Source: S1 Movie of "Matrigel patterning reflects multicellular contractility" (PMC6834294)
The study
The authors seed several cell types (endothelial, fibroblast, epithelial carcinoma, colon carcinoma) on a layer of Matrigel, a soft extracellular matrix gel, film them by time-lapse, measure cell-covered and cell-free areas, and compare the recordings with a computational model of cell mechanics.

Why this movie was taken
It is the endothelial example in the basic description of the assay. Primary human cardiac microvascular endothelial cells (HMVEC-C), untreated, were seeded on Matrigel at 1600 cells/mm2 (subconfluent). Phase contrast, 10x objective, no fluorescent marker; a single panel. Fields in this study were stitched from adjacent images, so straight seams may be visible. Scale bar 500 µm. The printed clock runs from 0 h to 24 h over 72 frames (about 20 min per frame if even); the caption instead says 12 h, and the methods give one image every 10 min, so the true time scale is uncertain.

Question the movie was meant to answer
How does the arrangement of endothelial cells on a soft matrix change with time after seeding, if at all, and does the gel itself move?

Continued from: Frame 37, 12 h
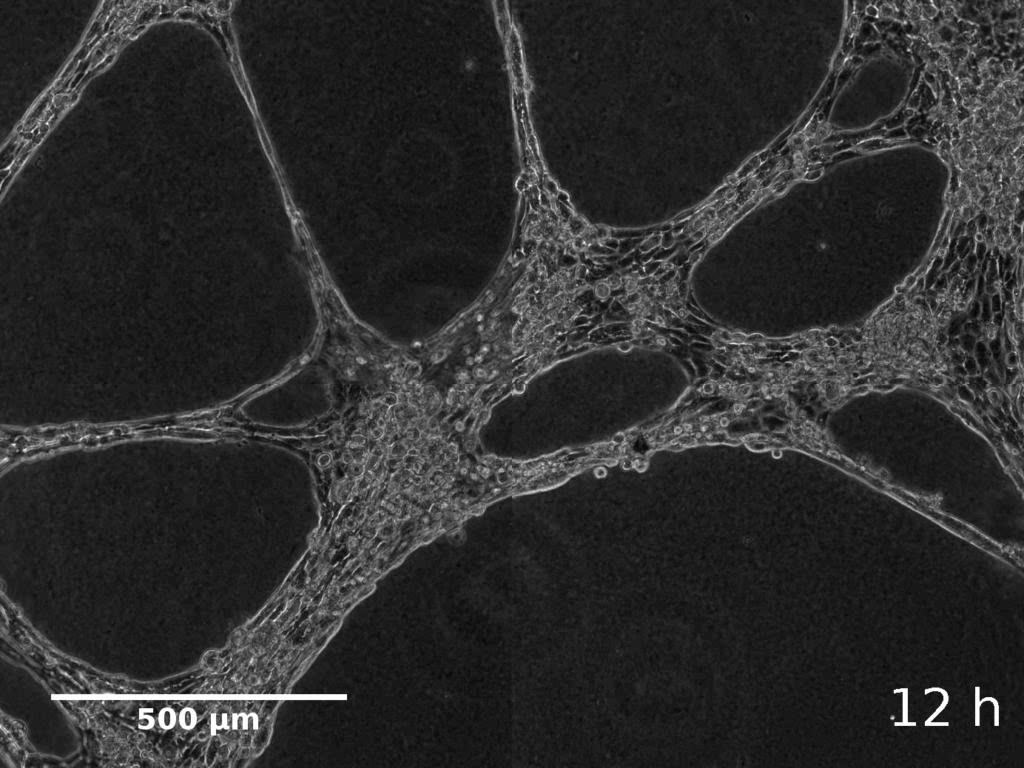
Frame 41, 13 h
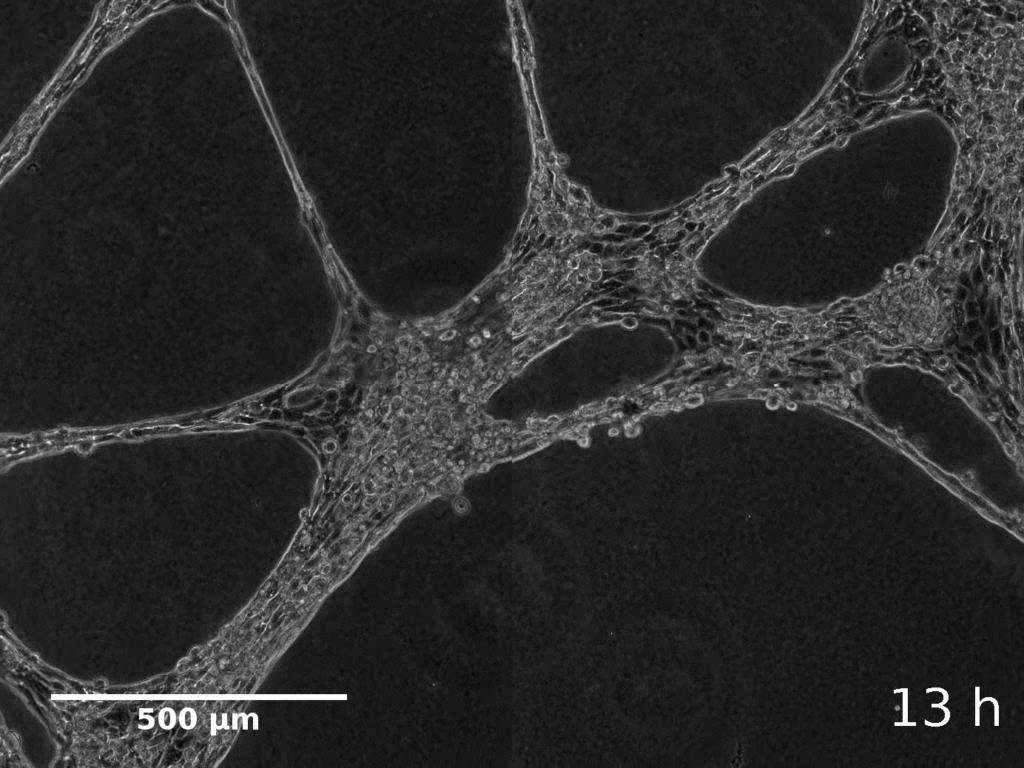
The endothelial network keeps closing its small gaps, and the narrow left one is now almost sealed: its cords zip inward from about 150 to 60 µm until only a slit remains in the main junction. The upper-right gap shrinks to roughly 100 µm and the centre gap flattens to about 165 µm. At the centre gap's retreating right end, cells form packed polygons, while cells in the cords stay elongated. The bottom gap's upper rim advances about 75 µm, probably still pulled by actomyosin in linked cells, and its left rim pushes the lower-left strand about 30 µm outward.

The gel continues to be drawn along at a fraction of the cells' speed. In the bottom gap it moves about 27 µm near the upper border and about 23 µm deeper in; in the right-centre gap the gel and its speck rise about 25 µm while both rims rise about 40 µm. In the lower-left gap it moves only about 10 µm, mostly leftward, so a uniform drift cannot account for these movements. Cells are therefore sliding partly over a gel they also drag, or compacting it at their edges. The top-centre speck again outruns both the gel and its cord and reaches the cord, as a cell or tethered body would.

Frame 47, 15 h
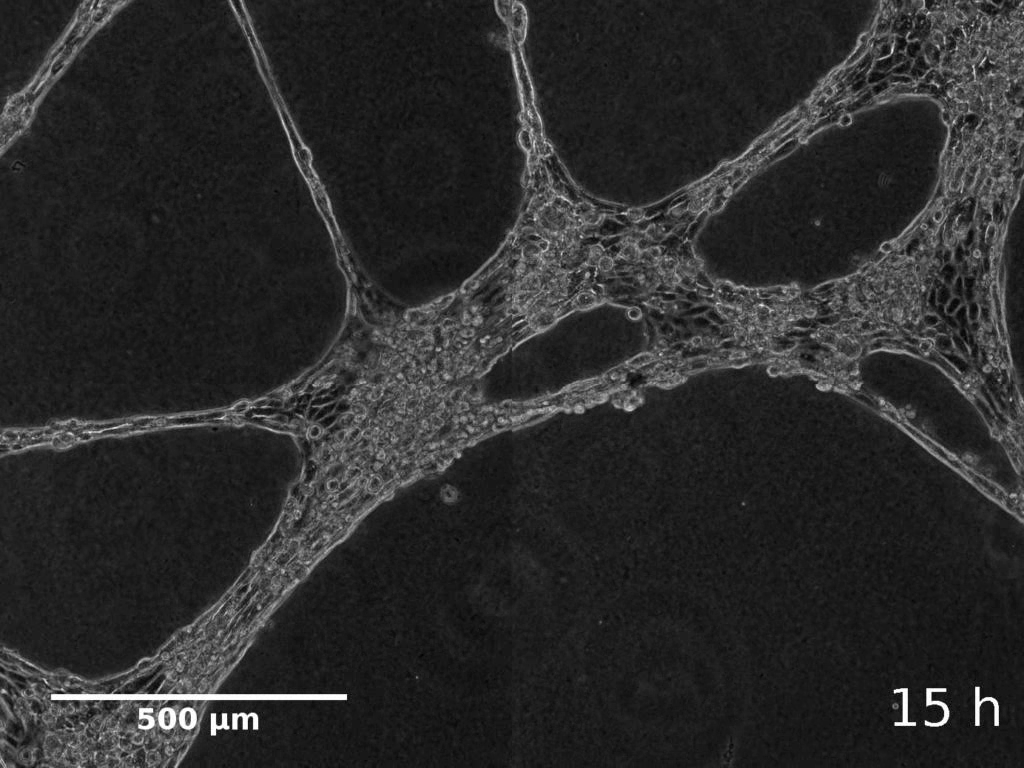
The endothelial network has finished closing its smallest visible gaps. The upper-right gap fills with packed polygonal cells, and the slit in the left junction is gone by 14 h, leaving similar cells where its edges met. The centre gap shortens from about 320 to 275 µm, mainly at its right end. Cells there probably spread inward while contractile cords narrow the opening. The right-hand cell mass also moves inward, exposing a new gap behind it and resolving into a strand, and the bottom gap's advance drives the lower-left strand about 50 µm into the gap beyond it.

The gel moves with this pattern. Within the bottom gap, bare gel near the upper border is drawn about 30 µm upward and to the left while the border advances about 45 µm; farther from the cells it moves about 22 µm, and toward the left it heads for the lower-left strand instead. Different directions, each toward nearby moving cells, show a gel being pulled outward from the middle of the gap. In the right-centre gap the gel and speck rise together by about 15 µm, half as far as the rims. A rounded body at the bottom rim lags as the cord leaves it behind, so cells probably also slide over the gel.

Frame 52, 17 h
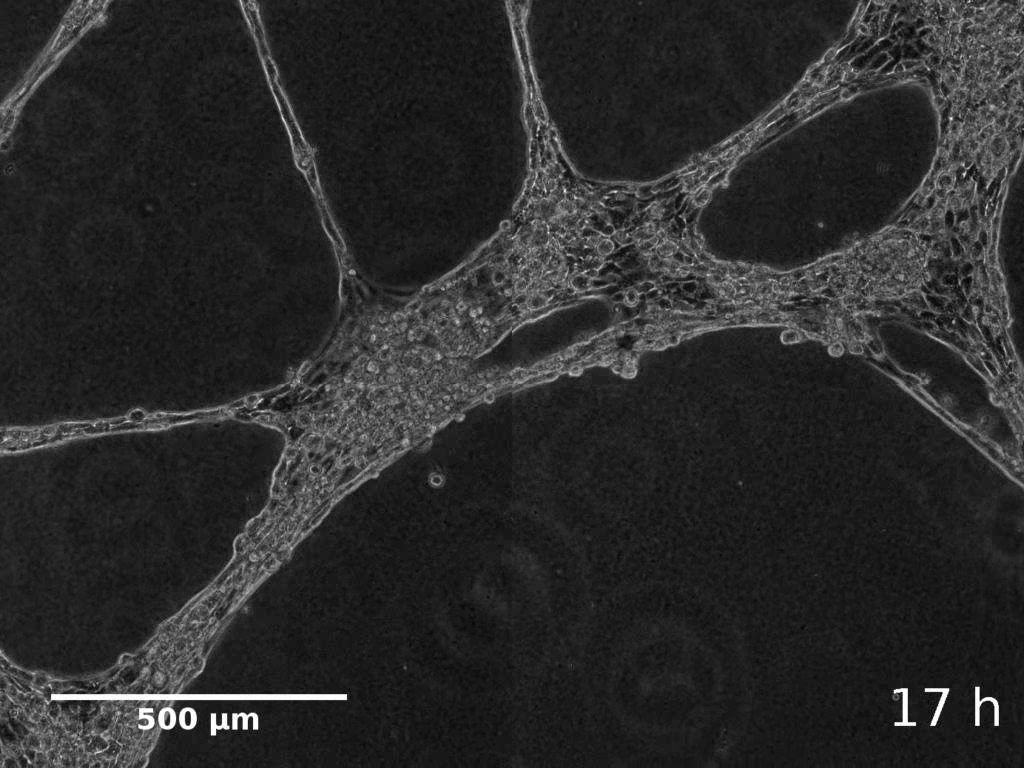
The endothelial network keeps condensing as the bottom gap expands and its upper border squeezes what lies above. That border rises by about 65 µm, while the cell band under the right-centre gap thins from about 140 to 110 µm at its narrowest and its cells align lengthwise, as expected under tension. The centre gap flattens to roughly half its former thickness, and packed polygonal cells keep filling its right end. The lower-left gap goes on shrinking as its right-hand strand moves about 35 µm into it. Rounded cells persist along the advancing border, probably poorly spread but carried with their neighbours.

The gel is still dragged at about half the border's speed. In the bottom gap it moves about 35 µm close to the border and about 25 µm deeper in, with two specks moving 35 and 25 µm in step with it. In the right-centre gap the bare gel rises about 20 µm while the upper rim rises about 30 µm and the lower rim about 50 µm. The bright speck there now stays put although the gel texture around it moves, so it has probably come loose or lies at another depth, and its stillness does not mean that the gel is still.

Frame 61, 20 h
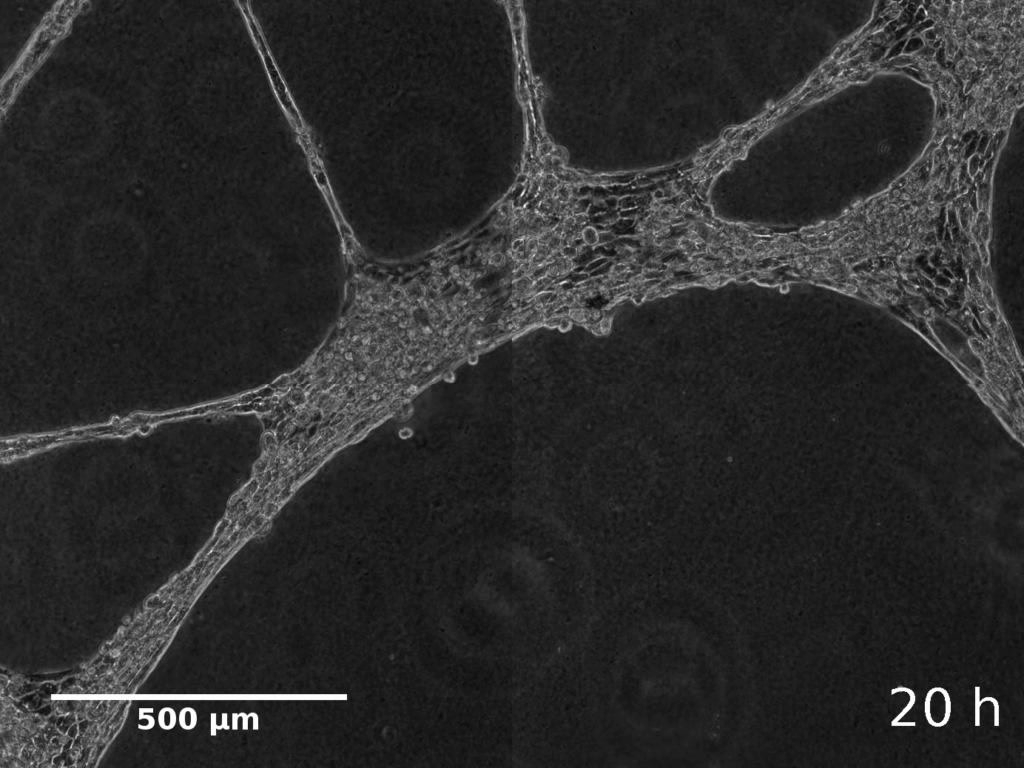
The endothelial network loses another hole: the centre gap flattens to a slit by 18 h and is gone by 19 h as the cords around it fuse into one broad strand. The bottom gap drives this, its upper border rising by about 90 µm. The small right-hand gap collapses to a remnant, and the right-centre gap keeps shrinking, its lower rim rising about 65-75 µm and its upper rim only about 20. Cells in the central junction lie elongated along the strand, and the lower-left strand thins as it sweeps outward, as expected if linked, contractile cells share tension.

The gel goes on following the cells. In the bottom gap it moves about 45 µm near the border, together with the upper speck, and about 30 µm far from it, so bare gel is stretched toward the strands; the border outruns it by about two to one. In the right-centre gap the gel rises by roughly 20-25 µm, so the lower rim advances over or compacts it. The stationary speck there is lost from view as that rim reaches it, but since it no longer moves with the gel it reports little. The rounded body left behind earlier now closes on the border, so it is probably tethered.

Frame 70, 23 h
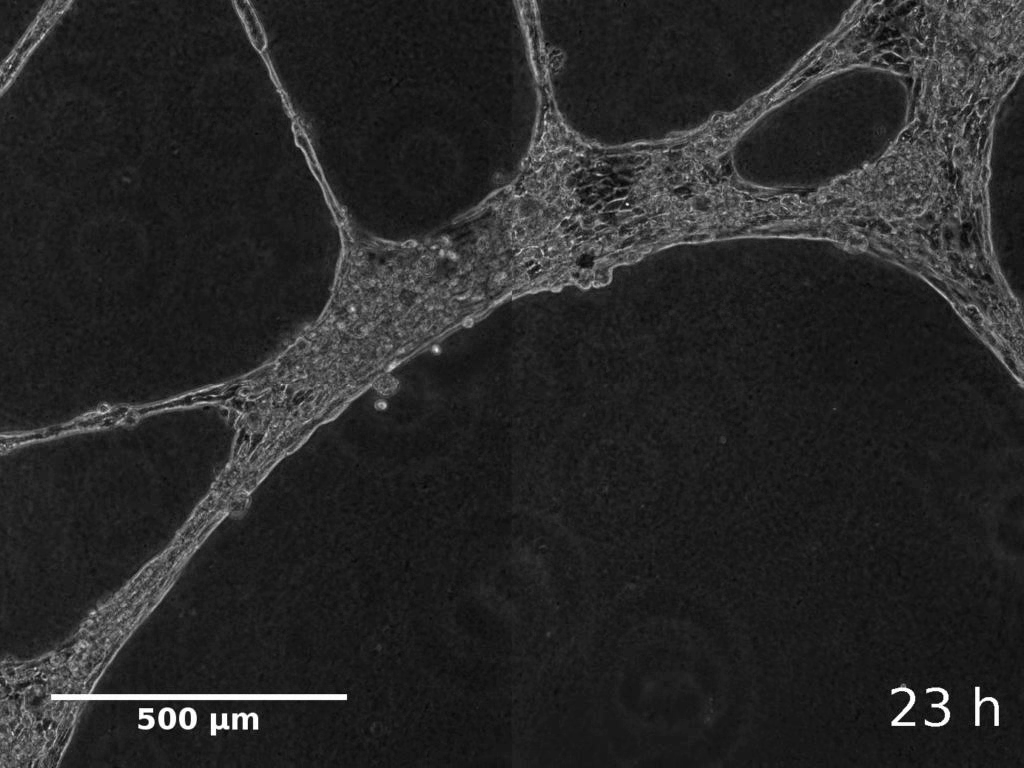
The endothelial network is still contracting at 23 h, with no sign that it has settled. The small right-hand remnant seals within the first hour, and the right-centre gap, once expanding, now shrinks from about 405 to 310 µm long. Its lower rim rises about 60 µm and both ends move inward, while its upper rim shifts only 10-30 µm. Linked cells around the much larger bottom gap are probably driving this: their border rises about 70 µm, somewhat slower than in the previous three hours, and flattens like a taut edge. The central strand narrows from about 240 to 205 µm as its cells compact, whereas the lower-left strand sweeps about 60 µm outward, eating into the gap beside it.

The gel is still being pulled as well. In the bottom gap it moves nearly 50 µm close to the border and about 30 µm far from it, carrying its specks with it, while gel in the lower-left and top gaps moves only about 15-25 µm. The gradient fits cells dragging the gel, and gel near the border now moves about two thirds as far as the cells, leaving the rest to sliding or local compaction. The tethered body follows the border closely.

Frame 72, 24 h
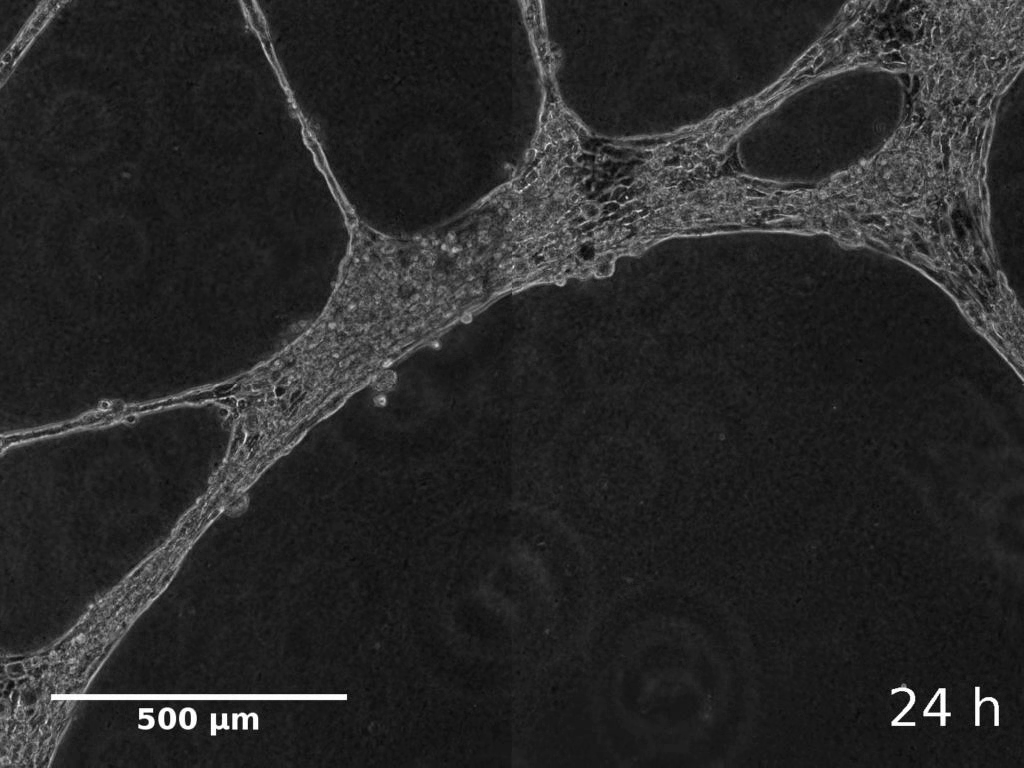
The endothelial network is still contracting when the movie ends, in small steps over these last frames. Around the bottom gap, the upper border rises by roughly 10 µm; a dark spot inside the strand above it moves about the same way, so the cell sheet is shifting with its edge. The right-centre gap shortens from about 310 to 295 µm as both ends move inward. The corner where the upper-left cord joins the central strand is pulled upward by about 15 µm and its angular rim becomes a smooth arc, as expected where tension from linked, probably actomyosin-driven cells meets. The interval is too short to tell whether contraction is slowing.

The tethered body and its neighbours still move with the border. Bare gel in the bottom gap also moves toward it, by up to about 9 µm close to the cells and about 5 µm far from them, so at this last moment gel beside the border nearly keeps pace with it. The arrangement never became stationary, and the cells were still dragging the gel when recording stopped; how far they also slide over it is less certain.

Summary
Endothelial cells on Matrigel stick to the gel and to each other, then behave like a linked, contracting sheet that drags the gel along. At 0 h they are round and patchily clumped. Within the first hour on the clock, bare patches widen before most cells elongate; then cells spread, bridge and line the gaps, and by 3 h these are smooth-rimmed ovals in a thick sheet. Afterwards the network coarsens without pause. Large gaps widen or merge as walls thin or fail, while small ones flatten, zip shut and fill with cells; the narrow left gap is sealed by 14 h and the centre gap by 19 h. By 24 h about four fifths of the field is bare, crossed by one broad strand with thin cords. Cells lie parallel along cords, and borders straighten into arcs, as expected if actomyosin tension passes through cell-cell junctions. Neither tension nor junctions were imaged directly, though the same study's A431 carcinoma cells keep smaller gaps when treated with blebbistatin or Y27632. Movement continues in the last frames, so no stable pattern is reached.

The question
The movie clearly answers the first half: the arrangement keeps changing, from scattered clumps (0 h), to a perforated sheet (3 h), to fewer, larger gaps (10-15 h), to a few condensed strands (24 h), with no plateau. Rates are uncertain because the printed clock and caption disagree.

It also shows that the gel moves. From about 6 h, the faint mottling of bare gel can be followed in most gaps. It shifts coherently, in a different direction and by a different amount in each gap, and in the bottom gap it fans out toward the surrounding strands, fastest near the cells. Drift of the stage or loose debris could not produce this, although some drift may be included. From 10 to 23 h the gel near that border moved about one third to two thirds as far as the border, so cells also slide over the gel or compact it beneath them; phase contrast cannot separate these. Earlier gel movement is unresolved. Isolated particles were poorer guides: some were tethered bodies, and the bright right-centre speck stopped while the gel around it moved. In other work, beads embedded in Matrigel were drawn under endothelial cells as networks formed, leaving dense gel beneath them [PMC6327038].

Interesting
1. A gap's fate seems to depend on its neighbours as well as its size. The right-centre gap expanded to nearly 500 µm long, then from about 14 h shrank to about 295 µm by 24 h as the larger bottom gap's border advanced. This could reflect a tug-of-war between rims. The reversal is clear, its cause only moderately so. Cutting one strand by laser and measuring recoil and neighbouring gap areas would test it.

2. Cells formed packed polygons where gaps closed (8-17 h) but were elongated in cords, perhaps because tension differs locally. I am confident of the shapes, not the cause. Traction or recoil measurements with labelled actin and VE-cadherin, with and without myosin inhibition, would help.

3. Bare gel in the bottom gap stretched, by roughly 2-5% in area per hour on the printed clock, while its border outran it. The stretch is well supported, but where the missing gel goes is a guess: it may pile up under the strands. Embedded beads imaged confocally under the strands, before and after removing the cells, would show whether gel accumulates there and whether it springs back.

